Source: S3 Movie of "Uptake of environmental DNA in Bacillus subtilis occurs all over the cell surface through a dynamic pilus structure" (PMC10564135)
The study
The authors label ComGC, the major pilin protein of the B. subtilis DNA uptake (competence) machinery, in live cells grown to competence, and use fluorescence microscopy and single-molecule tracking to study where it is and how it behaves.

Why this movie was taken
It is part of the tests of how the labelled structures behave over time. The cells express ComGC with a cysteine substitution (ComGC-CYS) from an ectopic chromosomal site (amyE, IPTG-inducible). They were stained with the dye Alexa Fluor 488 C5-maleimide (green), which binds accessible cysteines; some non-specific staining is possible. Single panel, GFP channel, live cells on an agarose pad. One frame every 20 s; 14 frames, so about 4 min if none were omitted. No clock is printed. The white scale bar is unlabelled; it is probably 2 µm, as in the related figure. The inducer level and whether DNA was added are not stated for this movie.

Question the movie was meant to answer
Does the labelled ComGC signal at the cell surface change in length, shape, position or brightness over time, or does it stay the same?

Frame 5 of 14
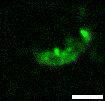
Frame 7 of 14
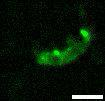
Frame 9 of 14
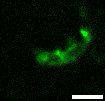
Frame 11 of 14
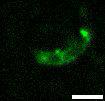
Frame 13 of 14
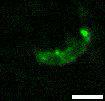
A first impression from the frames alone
A surface ComGC projection is lost over about 100 s while its anchoring site stays put. Frames: a short rod stands off the flank in frames 1-6. It is a rounded spot closer to the wall in frame 7, drops in brightness by frame 9, and is a weak focus by frame 11. The cell outline and the polar assembly do not move. The projecting half fades more than the cell body, so general bleaching does not explain the whole change. Known: B. subtilis has no dedicated retraction ATPase, while motor-driven competence pili in Vibrio move within seconds. Inference: slow retraction or disassembly at the base would fit. Filament shedding, breakage, or tilt with defocus remain possible, and this is one event near the resolution limit.

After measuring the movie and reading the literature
Short DNA-uptake pilus shrinks; paper reports it
In one Bacillus cell a short labelled filament loses its outer part within about four minutes while nearby signal fades much less; the source paper already marks this same event as pilus retraction, although this movie cannot prove the filament was pulled in rather than tilted, broken or bleached.

This is one event: 1 projection in 1 cell in 1 movie. The tests that would separate retraction from its rivals (z-stack, static-pilus bleaching control, faster frames, repeats) cannot be run on this file.

What is seen: the outer part of a short ComGC rod falls to 12% of its first value, against 54-67% for body regions, 58% for the rod's base and 82% for the polar focus. In tiles of similar brightness elsewhere in the cell, 0 of 24-31 per grid fade as far; the lowest late/early ratio is 0.40, the tip 0.25. The tip/base ratio also falls, so the rod does not simply dim as a whole. Drift is at most about 0.6 px and clipping slight.

What went against the first description: the loss begins before frame 6, and one exponential describes the tip tolerably. The shortening is 2-3 px, about 0.15-0.2 µm if the bar is 2 µm, below the resolution limit, and the half-maximum edge moves outward again in frames 11-12. The base focus shifts by about 60 nm, so 'stays put' holds only to about a pixel. The whole cell fades to 53%.

What is untested: the cause. Shortening towards the base is my leading reading at about 45%. Tilt is next: the tip falls while the base holds or rises by about two standard errors, then the base falls too. Few-dye bleaching and shedding remain possible; no freed spot was detected, but 20 s intervals could miss one. Nothing here tests a motor or its absence; that comes from the literature.

The finding is already in the source paper. Fig 4A prints these 14 frames, marks this projection, and calls it retracting. Stable anchoring, a seconds-to-minutes time scale and an unknown retraction factor are also stated. The paper's controls support that such projections are pili: 64 of 318 labelled cells had them, and none were visualised in 385 counted cells lacking the cysteine. A second marked retraction is printed in Fig 4B but its movie could not be opened. An earlier paper expected retraction here by spontaneous disassembly or a dual-function ATPase, and a V. cholerae pilus retracts without a retraction ATPase.

What is left as new is a measurement: tip loss exceeds matched fading in this one case. It does not choose between retraction and tilt, and I score the finding low.

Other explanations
1. Tilt or bending of an intact filament, about 25%. For: tip falls while the base does not; base 179 (frames 4-6) to 192 (7-8), difference 13 with standard error about 6.7, and the choice of frames was post hoc. Against: base then drops to 145 (frames 9-10) and needs a second cause. Steady polar focus excludes global defocus, not local tilt. Not tested.
2. Bleaching of few dyes, tip first, about 15%. For: tip loss starts at frame 1; exponential tolerable; cell dims to 53%; a static filament lacks dye exchange. Against: 0 of 24-31 tiles per grid fade as much and tip/base falls; the polar focus keeps 82%, though it is one brighter structure. No bleaching control on a static pilus.
3. Breakage or shedding, about 10%. Against: no new spot outside the cell, but a fragment could leave within 20 s.
4. Compression, drift or global defocus alone, about 5%. Against: drift at most about 0.6 px; the same change is visible in the separately printed Fig 4A. Lower-edge width did broaden to 3.6-4.1 px in frames 13-14, after the main loss.

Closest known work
Nearest: PMC10564135, the source (opened): same cell, event and reading. Left as new: only the matched-fading and tip/base measurement, a check rather than a finding.
PMC8262900 (opened in passages): in 2021 called B. subtilis pilus retraction unreported but very likely, perhaps by spontaneous disassembly or a dual-function ATPase. Same idea; no pilus movie in passages read.
PMC12040237 (opened in passages): S. pneumoniae competence pili highly dynamic, retraction mechanism unclear, citing Lam 2021 (not found in my searches, not read). Other species.
PMC5207764 (opened in passages): V. cholerae TCP retract without a retraction ATPase, dependent on TcpB. Different pilus and assay.
PMC6370729 (opened in passages): 2019 review of these filaments.
PMC12019362 (search abstract only): CpaF, a bifunctional ATPase for Tad pili.

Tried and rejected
Gaussian fit of rod length: long sigma 3.1 to 2.6 px over frames 1-6, then orientation flips and later fits lock onto cell signal, so not used after frame 6. Local-background integrated intensity for signal conservation: too noisy (4733, 3649, 4048, 2792...). Lower-edge width as focus measure: noisy, 2.1-4.1 px. Step and two-line models: better than one exponential in the two-line case, but not decisive. S2 and S4 GIFs refused.

